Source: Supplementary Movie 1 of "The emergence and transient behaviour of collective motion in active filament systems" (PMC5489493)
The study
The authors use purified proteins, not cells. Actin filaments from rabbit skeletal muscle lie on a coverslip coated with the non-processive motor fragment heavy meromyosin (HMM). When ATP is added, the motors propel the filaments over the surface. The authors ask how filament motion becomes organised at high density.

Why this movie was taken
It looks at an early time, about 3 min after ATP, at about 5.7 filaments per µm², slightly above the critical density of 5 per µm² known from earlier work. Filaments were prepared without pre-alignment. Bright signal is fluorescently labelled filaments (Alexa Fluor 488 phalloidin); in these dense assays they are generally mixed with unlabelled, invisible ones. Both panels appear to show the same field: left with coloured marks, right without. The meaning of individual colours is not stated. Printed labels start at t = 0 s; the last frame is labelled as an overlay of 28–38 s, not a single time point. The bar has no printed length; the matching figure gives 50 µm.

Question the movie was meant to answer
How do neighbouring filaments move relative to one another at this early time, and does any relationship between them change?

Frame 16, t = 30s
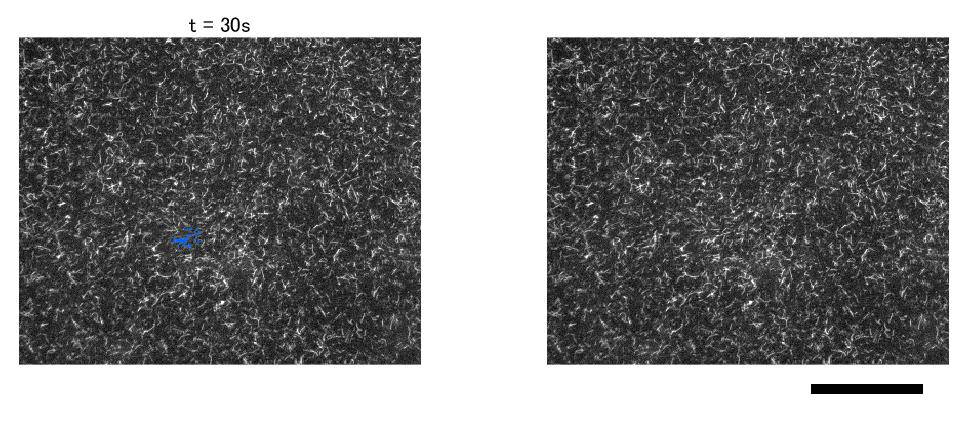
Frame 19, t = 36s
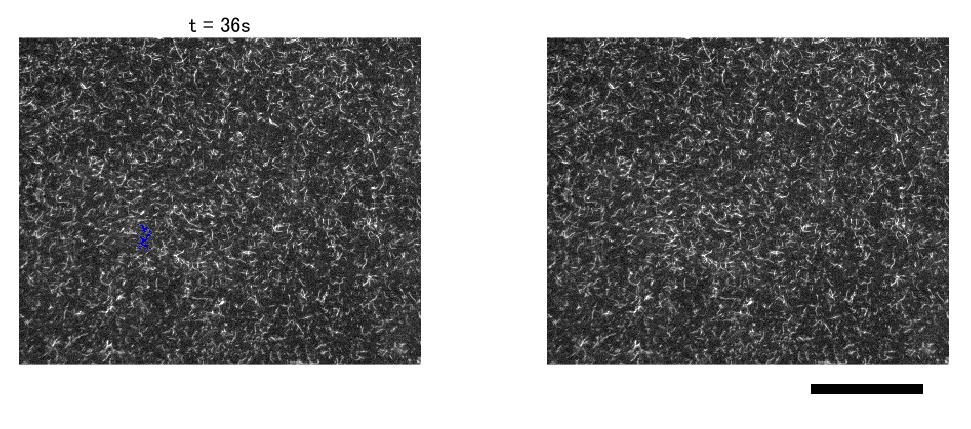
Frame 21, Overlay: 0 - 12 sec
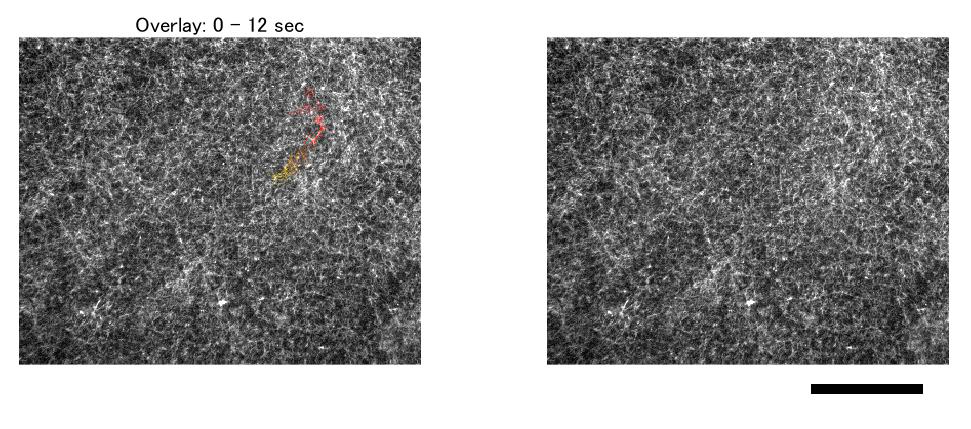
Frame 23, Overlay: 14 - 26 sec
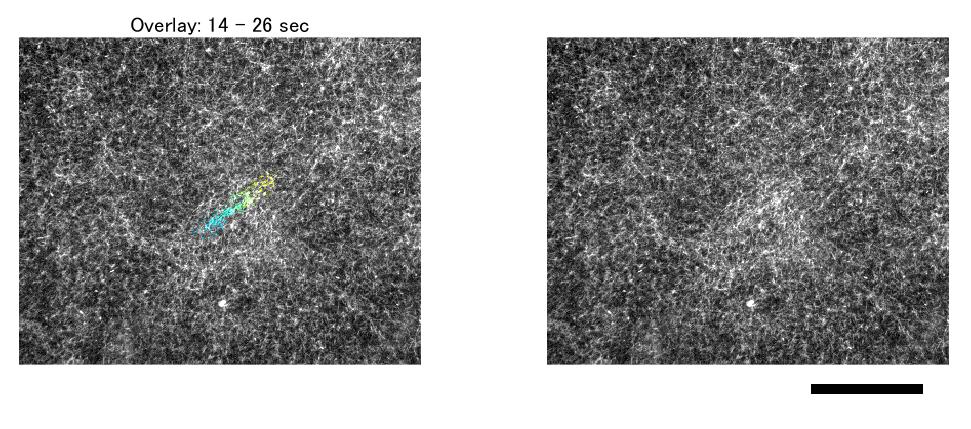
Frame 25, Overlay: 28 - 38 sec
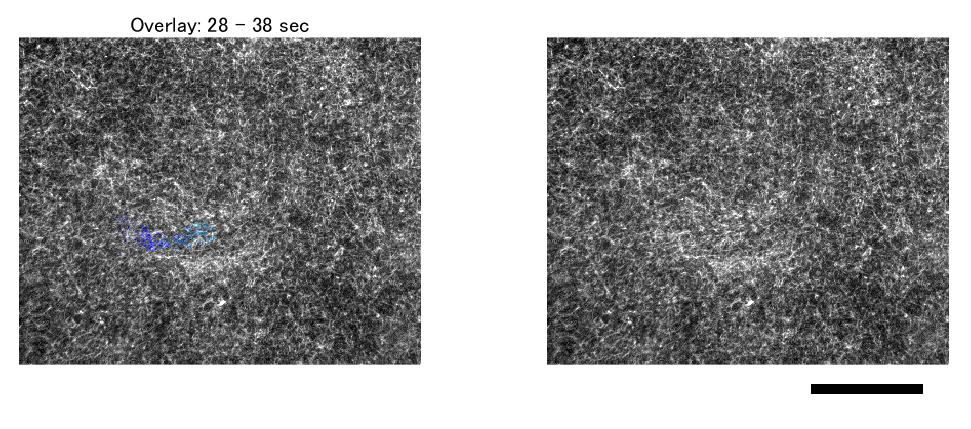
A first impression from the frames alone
Unmarked filaments trace nested arcs curving the same way as the marked group: a possible early swirl just above the critical density. The 28–38 s overlay shows several roughly concentric curved streaks over some tens of µm, beside and outside the marked track, including in the panel without marks. The marked path bends in the same sense, and almost all its heading change over the movie has that one sense. The 0–12 s overlay has a curved marked track but no equally clear nested arcs, so the structure may have developed during the movie. Inference: the group may ride the inner side of a large, loose vortex with a radius of a few tens of µm, instead of being turned only by random local collisions. Swirls are established in much denser actin motility assays; a transient one minutes after ATP near the onset of order would suggest that curvature appears together with polarity. The overlays cannot show direction of travel along the arcs.

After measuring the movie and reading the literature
Turning filament patch leaves faint arcs, no swirl
In one movie, the faint curved streaks in the last summed image look like the trail of a loose patch of actin filaments that turns as it crosses the field; the arcs are barely stronger than chance, and the swirl the first reader suggested was not detected.

The test the vortex idea needs came out negative or too weak. In 28-38 s, filaments move one way on the inner, marked part (z 5.2), but at none of four other regions on the supposed swirl did polar flow exceed its null. The whole-field flow map does not exceed its null in any of three windows. With two seconds between downsampled frames, a weak swirl could be missed. This is one field and one event.

Slightly above the density at which order appears, actin filaments driven by HMM form short-lived co-moving patches, which the authors call seeds. The first reader saw nested arcs beside the marked seed. The streaks are visible in the unmarked panel, but the overlays behave as sums of frames, so any curving filament draws a curved streak. Two of three arc measures do not beat overlays of randomly chosen frames. The third, restricted after seeing the image, is marginal: 10.0-10.15 against a 95th percentile of 9.6 and a maximum of 10.7, with 10.55 for the flipped image.

What is firm is a travelling density patch. A tracker that ignores the marks stays within 10 px of them in 20 of 20 frames, and 0 of 300 time-shuffled movies score as high. It turns clockwise on screen by about 106-119 degrees in two bouts. A second, lower lobe is weaker: it just beats shuffles for 20-38 s (0 of 200) but not for 28-38 s alone (22 of 200). Rows through the patch and through the outer arc both drift left at 10-12 px per 2 s, above shuffles and near the gliding step of 14-15 px. Filament motion following the lobe was not resolved.

A broad seed that turns would draw such arcs (inference). The turn needs no vortex: with the persistence the paper reports inside clusters, about one random path in three turns as far. What turned the patch is untested.

The paper already draws this seed's curved path (Fig. 1), nested arcs in a bending mature cluster (Fig. 4a; Movie 2) and a hooked cluster track (Fig. 5b). A recent study contrasts polar clusters and streams for skeletal myosin with rotating rings for a chiral plant myosin.

Verdict: a turning seed, already plotted, with marginal arcs; the swirl is unsupported. Full-rate recordings of many early fields would show whether seeds bend as a body.

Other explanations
1. Loose vortex with the group on its inner side. For: arcs and path bend in the same sense; the lower lobe drifts left too. Against: in 28-38 s polar flow is above null at 1 of 5 regions tested on the supposed swirl (the inner, marked one) and at 0 of 4 others (lower arc, lower wide, upper-left end, right arm); the flow map overall equals its null in 3 of 3 windows. Sensitivity on the outer arc is low, so a weak swirl is not excluded. About 5%.

2. Chance arcs from summing dense random tracks. For: 2 of 3 arc measures do not beat shuffles, and the flipped image scores higher. Against: the underlying patch and, more weakly, its lower lobe are coherent in time. As the main cause of the nested look, about 17%.

3. Two neighbouring seeds. For: a second density path at 20-38 s. Against: it starts beside the first and moves the same way; in 28-38 s alone it is not above null. About 7%.

4. Illumination, drift or bleaching. Against: the patch crosses the field after flattening; frame mean stays 64-67. About 1%.

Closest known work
Nearest: PMC5489493 (source, opened): Fig. 1 plots this seed's curved path, Fig. 4a nested arcs in a bending cluster, Fig. 5b a hooked cluster track. What is left as new is small: the mark-free detection of this one seed over all 20 frames and a weakly supported lower lobe.

PMC12867714 (opened by passages): dense actin on a chiral plant myosin forms clockwise rings about 10 min after ATP, and transient ~100 µm clockwise vortices with methylcellulose. It reports near-straight paths (0.47 +/- 8.8 deg/µm) and polar clusters or streams for skeletal myosin. Differs in motor; speaks against a motor-driven swirl here.

PMC9095588 (opened by passages): actin gliding inside spherical vesicles forms polar vortices through confinement.

PMC7749307 (opened by passages): theory of coexisting polar and nematic patterns; notes clusters near onset of order.

Earlier swirl papers in denser actin or microtubule assays were not found in the open search and not opened.

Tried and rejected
Vorticity mapping: flow map equals its null (rms 0.0045 vs 0.0046, 0.0052 vs 0.0052, 0.0056 vs 0.0052), so not usable. Circle fit and free arc search: no excess. Restricted arc search: marginal, chosen after the fact. Correlation following the lower lobe: no excess; there the mark gave 3.9 vs null 3.4. An argmax track of the lobe jumps about (175,206) to (231,218) at 20-22 s and 222 to 177 px at 30-32 s, so it is not a clean track. Turning as evidence for a vortex: a persistent random walk over 126 µm turns at least 119 deg net in 31-47% of runs for correlation lengths 30-60 µm; the paper's in-cluster value corresponds to about 55 µm, so about one in three. Time-shuffled nulls remove all temporal continuity, so they show a coherent patch, not how rare such patches are; with 80 px masked, the next best path scores 44.7 and is not a comparable second seed. Movie 2: arc search and shuffles were not run; orientation and flow only, and a spot near its edge with zero flow still has orientation strength 0.54. Checks returned no output and were rerun.

